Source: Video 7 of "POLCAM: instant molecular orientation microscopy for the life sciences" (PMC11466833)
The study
The authors put a polarization camera, with tiny polarizers at four angles over its pixels, on a wide-field fluorescence microscope to measure how fluorescent molecules are oriented, and test it on single molecules, fibrils and cells.

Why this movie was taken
It demonstrates diffraction-limited 3D time-lapse polarization imaging in live cells. A live human T cell (Jurkat-derived J8 LFA-1 line) on a coverglass coated with OKT3 antibody is stained with 200 nM NR4A, a Nile red-derived plasma membrane dye. Volumes were made by scanning the objective axially, about 1 min per volume. The movie opens with a title card; the recording is replayed four times. The colour map is not stated for this file: the paper uses either a DoLP map (blue, low degree of linear polarization; orange, high) or an HSV map (hue, polarization angle; saturation, degree of polarization; brightness, intensity). The caption calls the cell's membrane protrusions filopodia. Scale and total duration are not stated.

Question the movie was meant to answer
How do the shape of the T cell membrane and its polarization signal vary across the cell and over time on the coated glass?

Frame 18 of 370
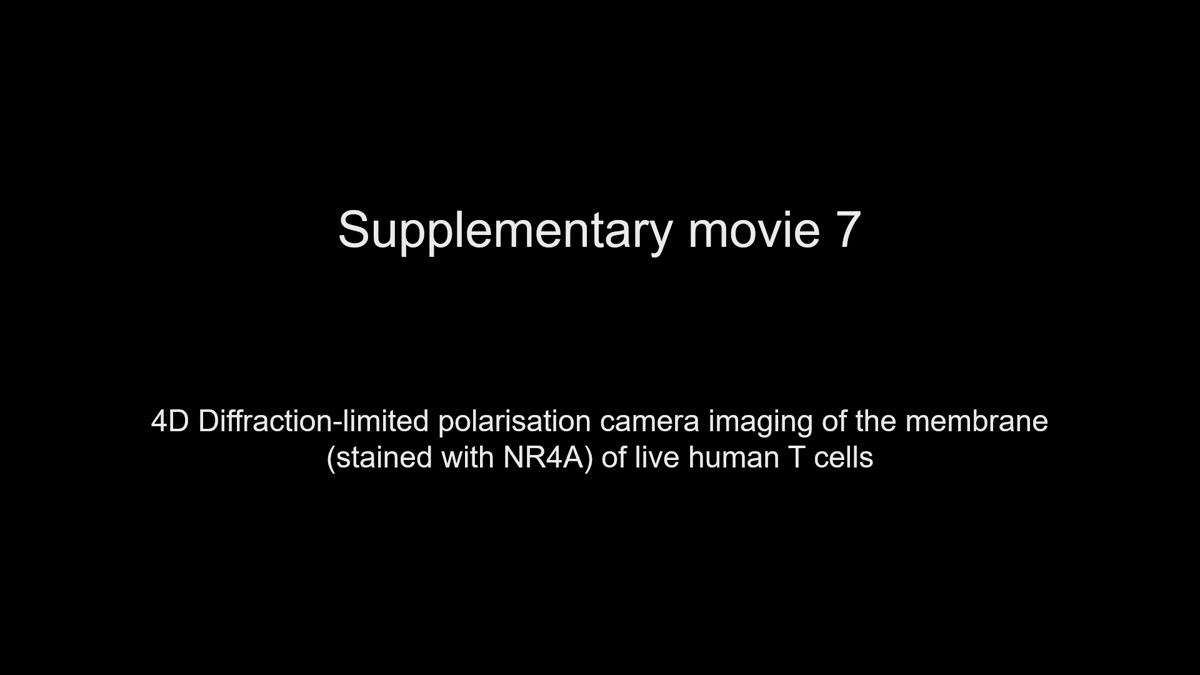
The system is a living Jurkat-derived T cell meeting glass coated with OKT3, an antibody that binds the CD3 part of the T cell receptor complex. In other work, such surfaces trigger receptor signalling and actin remodelling. The cell, normally covered in actin-supported microvilli, flattens against the surface, spreads by lamellipodia and extends thin protrusions, here called filopodia.

NR4A reports on the membrane enclosing all this. Its Nile red core sits among the lipid tails and its anchoring group favours the outer leaflet (PMC8651516). In ordered membranes, the parent dye Nile red wobbles less and so polarizes more strongly (PMC7674432); its emission dipole is expected, and probably NR4A's too, to lie roughly along the membrane normal. Membrane seen edge-on, as at the cell's flanks, should therefore give strongly polarized light whose angle follows the local normal. Flat membrane against the glass should give little net polarization, because its dipoles would point mostly along the optical axis. Folds smaller than the resolution should also average out, so low polarization alone would not prove disordered lipid.

The experiment asks how this pattern and the cell's shape change from volume to volume, about a minute apart, so faster ruffling will be missed. The cell's state is still unknown: this frame is only the title card, showing neither membrane nor contact with the glass.

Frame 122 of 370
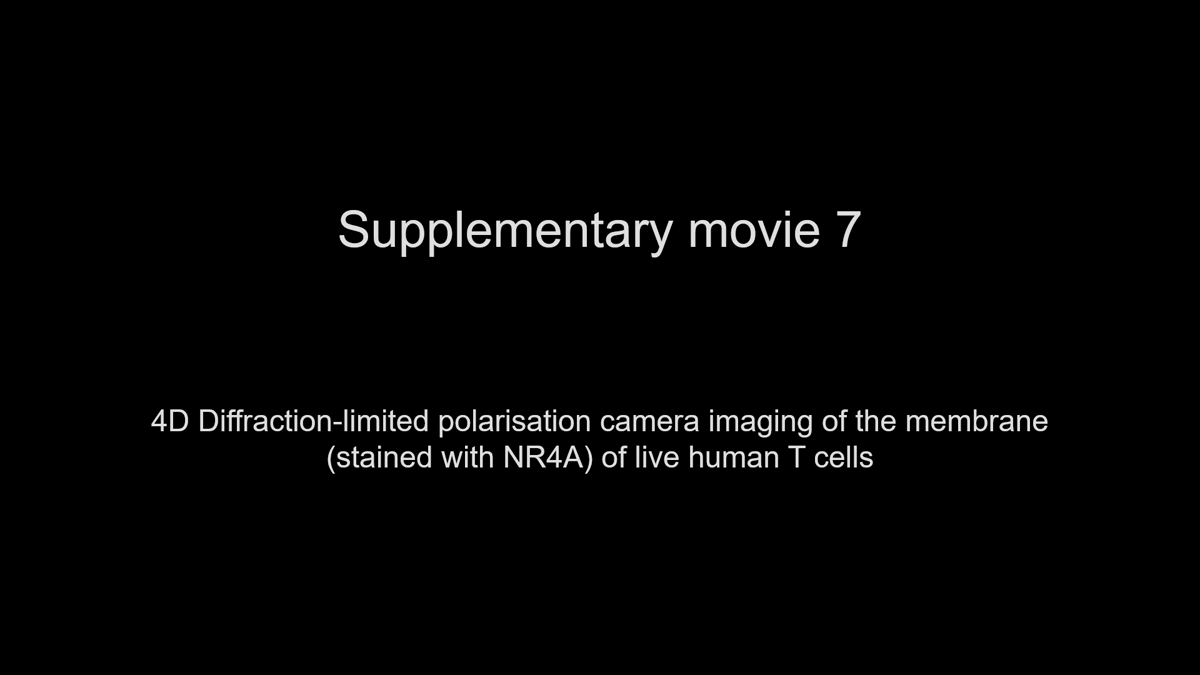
The T cell has still not come into view, so this interval says nothing about its spreading, its protrusions or the order of its membrane. The title card remains, only slightly dimmer as if starting to fade. The roughly one hundred frames that have passed are therefore not time the cell has spent on the OKT3 surface, and they should not be counted toward the pace of any response.

When the cell appears, its time on the antibody will be unknown. Jurkat-type cells on anti-CD3 glass usually spread within minutes in other work, so at about a minute per volume, the first volume could catch the cell still spreading or already flattened. Its shape, and whether its edge advances between volumes, will be the evidence for which.

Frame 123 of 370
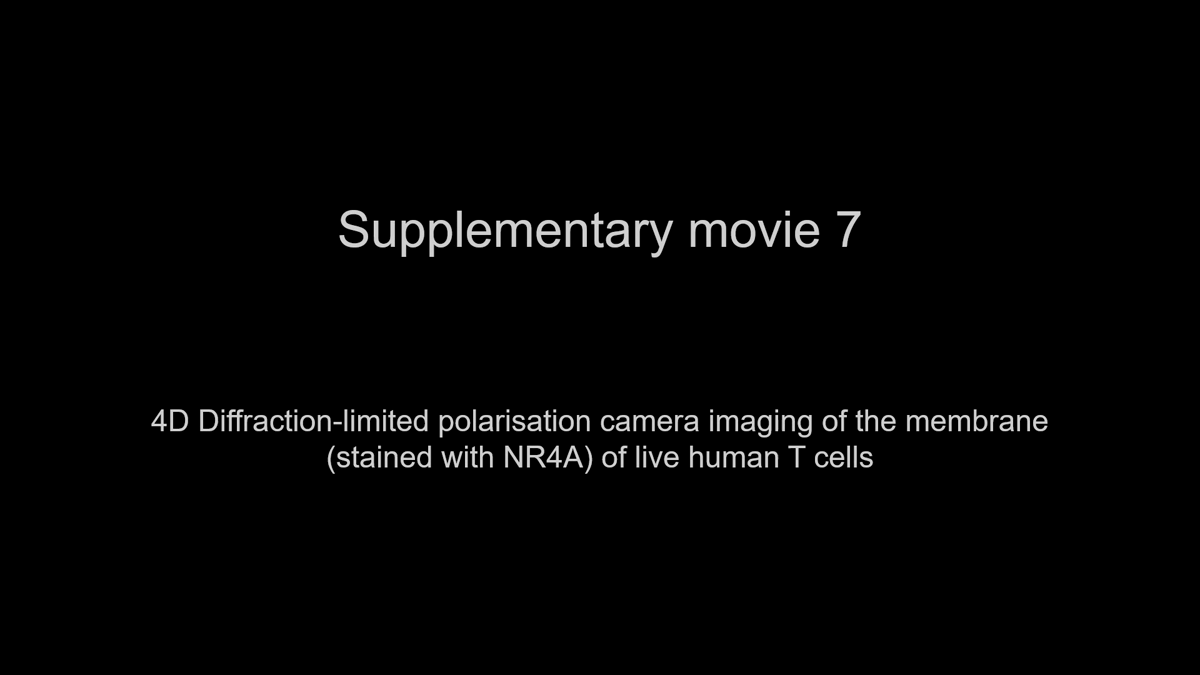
The T cell is still out of view, so nothing about its membrane, its protrusions or its grip on the OKT3 surface can be read from this interval. Only the title card is present, dimming a little further, which bears out the earlier guess that it is fading; the fade is an edit and carries no NR4A signal, so it should not be read as dye loss or bleaching. One frame of title is also not a step in the cell's own time, which will advance only from volume to volume, about a minute each. The questions of whether the cell is still spreading or already flattened, and whether its edge-on membrane is more strongly polarized than its contact face, remain open until the first volume appears.

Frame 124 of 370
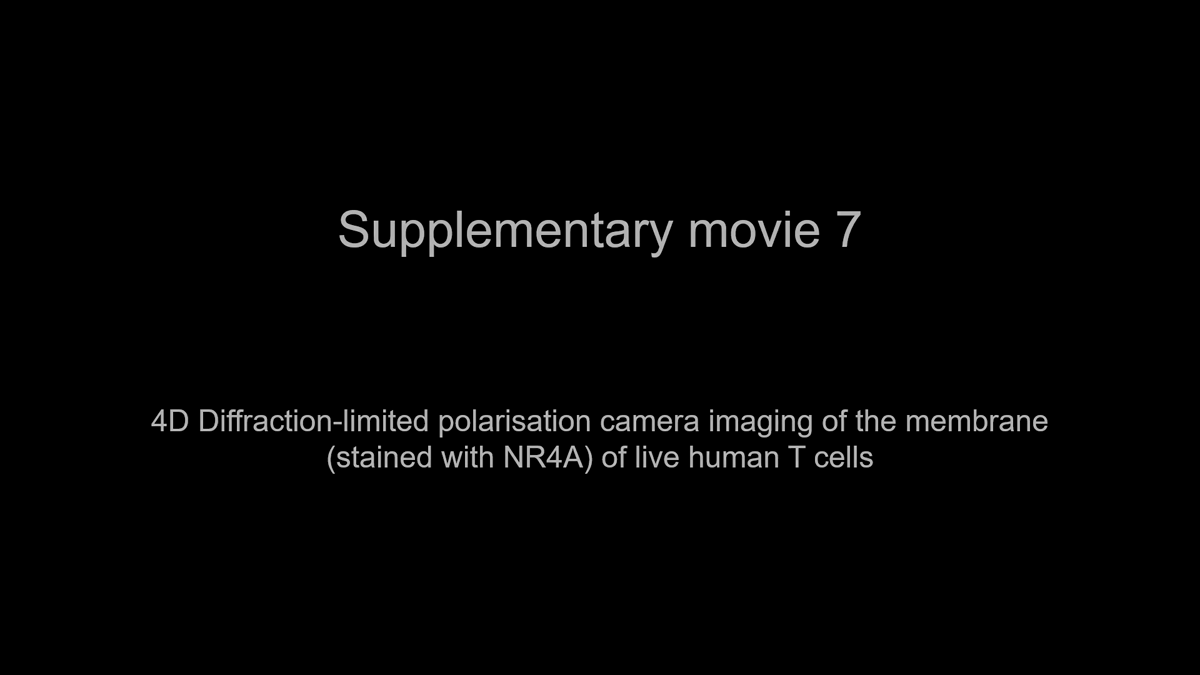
The T cell is still not in view, so this interval adds no evidence about its membrane, its protrusions or its response to the OKT3 surface. Only the title card is shown, and it dims again by a further step, which now makes the fade-out clear; no NR4A signal is involved. No cell time has passed.

One caution matters for what follows. If the recording fades in the same way as the title, the whole cell could brighten together in its first frames without any dye entering the membrane or any change in lipid order. A real change in the cell should instead be local, such as an edge that advances, a filopodium that lengthens or retracts, or a stretch of membrane whose polarization shifts as it tilts relative to the glass.

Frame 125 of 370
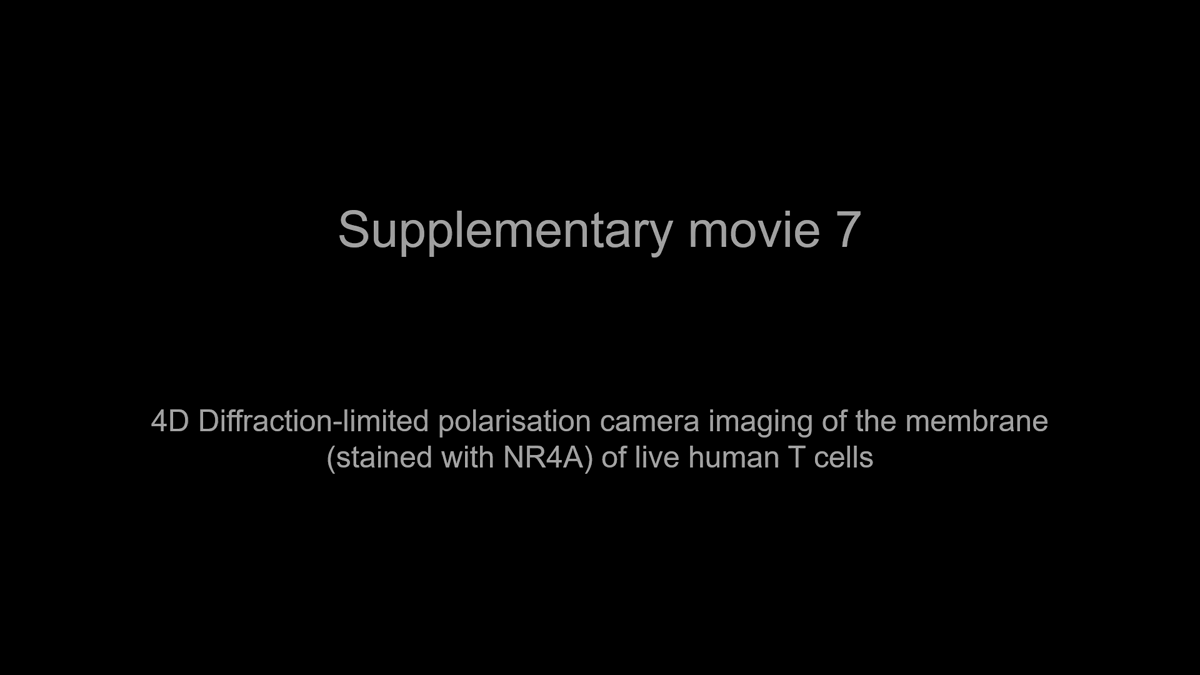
The T cell remains out of view, so this interval shows nothing of its membrane, its protrusions or its hold on the OKT3 surface. Only the title card is present, one step dimmer than before, and no NR4A signal has appeared, so no cell time has passed and the questions about its spreading state and membrane polarization stand as they were.

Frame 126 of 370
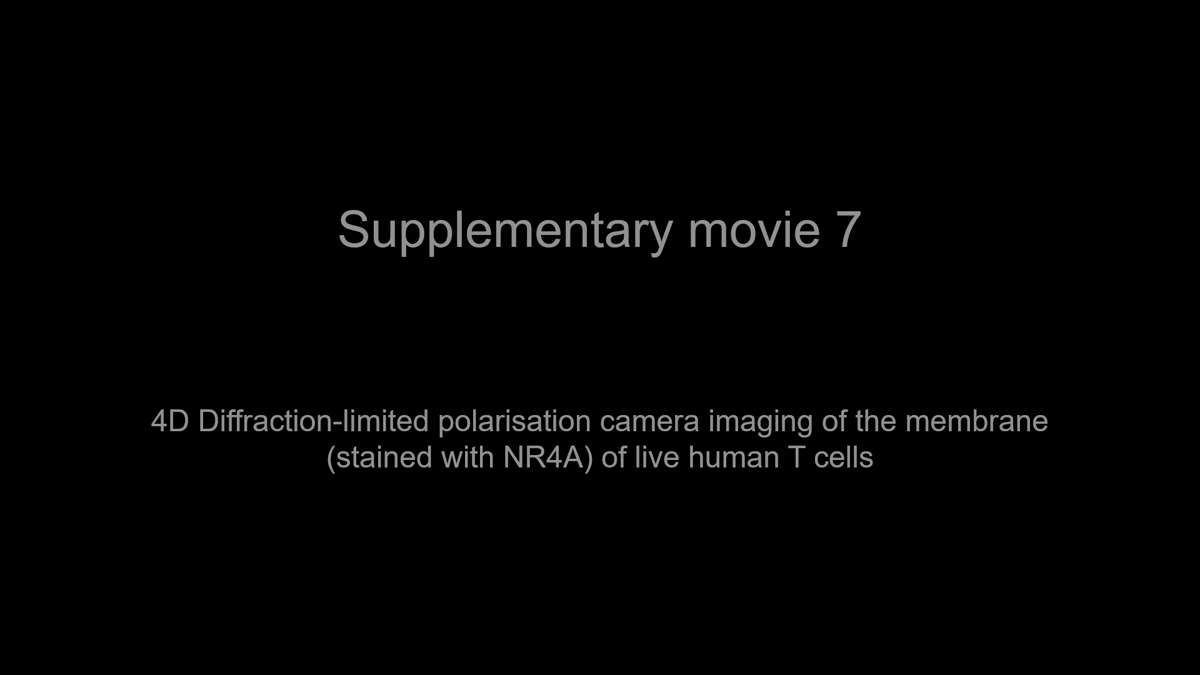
The T cell is still out of view, so this interval gives no evidence about its spreading, its filopodia or the orientation of NR4A in its membrane. Only the title card is present, one step further into its fade, and no cell time has passed. The earlier predictions, strong polarization where the membrane stands edge-on at the flanks and weak polarization where it lies flat on the OKT3 surface, are therefore neither supported nor weakened, and they wait on the first volume.

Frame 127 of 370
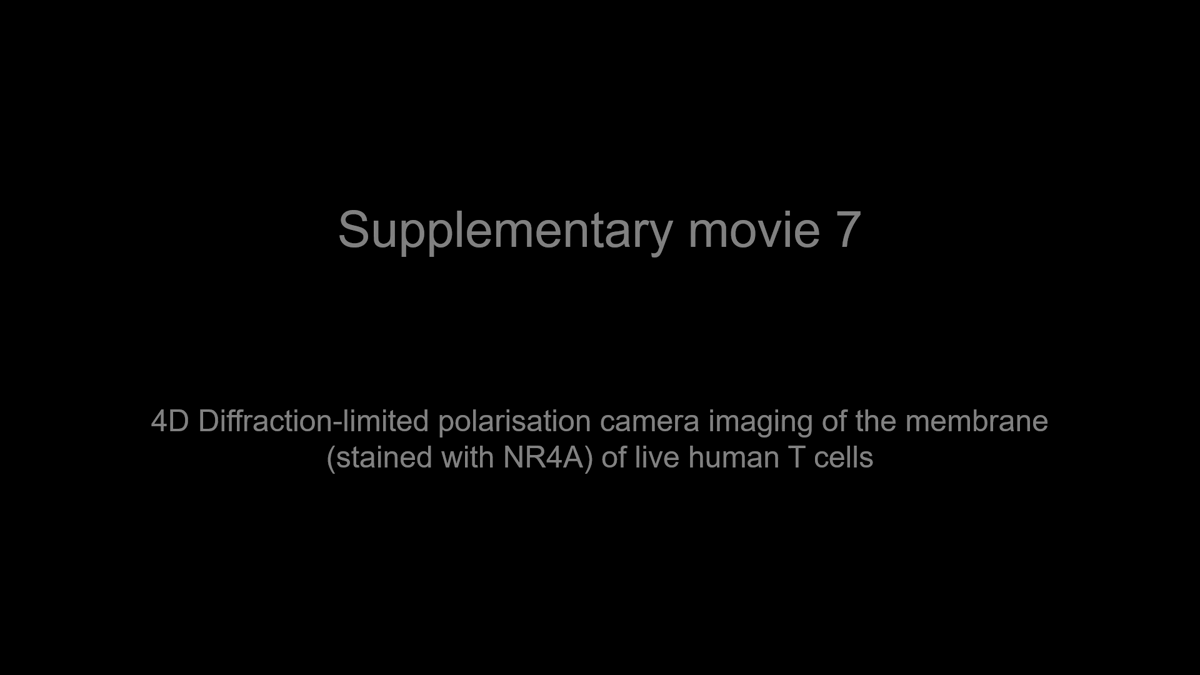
The T cell has not yet appeared, so this interval says nothing about its spreading on OKT3, its filopodia or how NR4A is oriented in its membrane. Only the title card is present, one step further into its fade; no membrane signal has emerged and no cell time has passed. What the cell was doing when imaging began, still spreading or already flattened, remains an open question for the first volume.

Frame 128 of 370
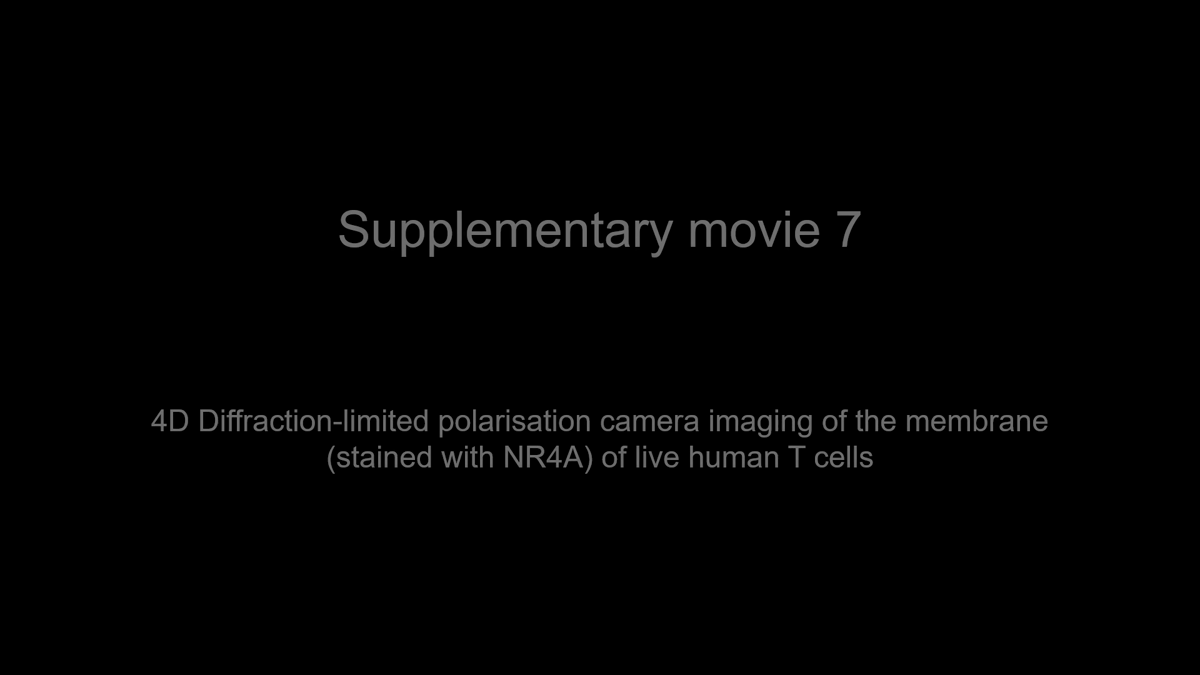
The T cell is still out of view, so this interval shows nothing of its spreading on OKT3, its filopodia or the orientation of NR4A in its membrane. Only the title card is present, one step further into its fade, with no membrane signal beneath it; no cell time has passed, and the question of whether imaging caught the cell still spreading or already flattened stays open.

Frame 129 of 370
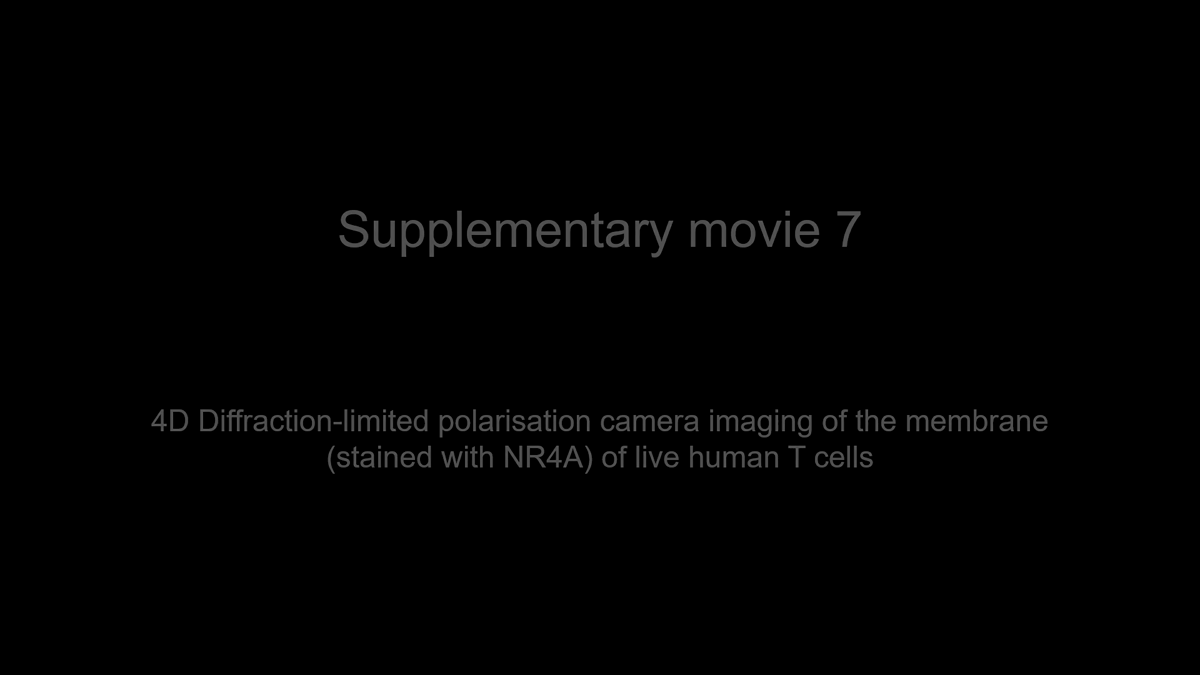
The T cell is still out of view, so this interval adds nothing about its spreading on OKT3, its filopodia or the orientation of NR4A in its membrane. Only the title card is present, another step dimmer, with no membrane signal showing beneath it. No cell time has passed, and whether imaging caught the cell still spreading or already flattened, and whether its edge-on flanks are more strongly polarized than its contact face, must wait for the first volume.

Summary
The nine annotated frames (18 and 122 to 129) hold only the fading title card, so no note describes the cell. The rest of the file does show it, appearing from frame 137 as about 22 volumes (roughly 21 minutes at one per minute). The recording plays four times, the last pass stopping one volume short.

The T cell appears as an open-topped bowl of membrane, with neighbours on two sides and thin protrusions running from its lower flank to the glass. For the first eight or so volumes these strands stay taut, and one fork, marked by arrowheads in the inset series labelled 0 to 6 min, shifts from beside the cell body toward the glass. Between 4 and 6 min most strands vanish and the flank is left smoother. Small membrane stumps remain on the glass to the end. No broad lamellipodium is seen to advance. One neighbour fades away from the cell's side over the first ten volumes; the other comes to touch it.

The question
The movie's own key answers which map is used: degree of linear polarization from 0 to 0.5, with intensity as brightness. Polarization angle is not shown.

Polarization varies across the cell as expected from membrane tilt. Read roughly from the key, the steep flank in the inset runs at about 0.30 to 0.38, the protrusions at about 0.15 to 0.18, and membrane near the glass is also low, though out-of-focus light pulls these values together.

Over time, the front flank in the volumes rises from about 0.25 to 0.31 as its weakly polarized streaks disappear, then drops to about 0.24 in the next volume, just as the strands are lost, and stays near 0.25. NR4A signal there falls by about a third from first volume to last while polarization ends where it began, so dimming alone does not explain the pattern. A weakly polarized glow over the cell in the last three volumes also brightens the space outside it, so it is probably an out-of-focus body above rather than a lipid change.

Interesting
First, the stumps may be membrane that the cell has shed. T cells on anti-CD3 glass are known to leave rod-shaped microvilli behind, mostly after 20 minutes (PMC6128830). Confidence is moderate: this movie shows neither scission nor receptor, and the time since landing is unknown. Labelled receptor plus NR4A, followed until the cell leaves, would test it.

Second, the moving fork may be two membrane tubes merging along their length; pulled tubes brought close together do coalesce into a three-way junction (PMC11900186). Confidence is low, since the cell body rising or one strand detaching would look similar. Faster imaging of single strands, with and without actin inhibition, would separate these.

Third, the brief rise in flank polarization may come from membrane folds being pulled flat rather than from greater lipid order. Confidence is low; an independent lipid-order readout, such as NR4A's emission spectrum, would tell them apart.

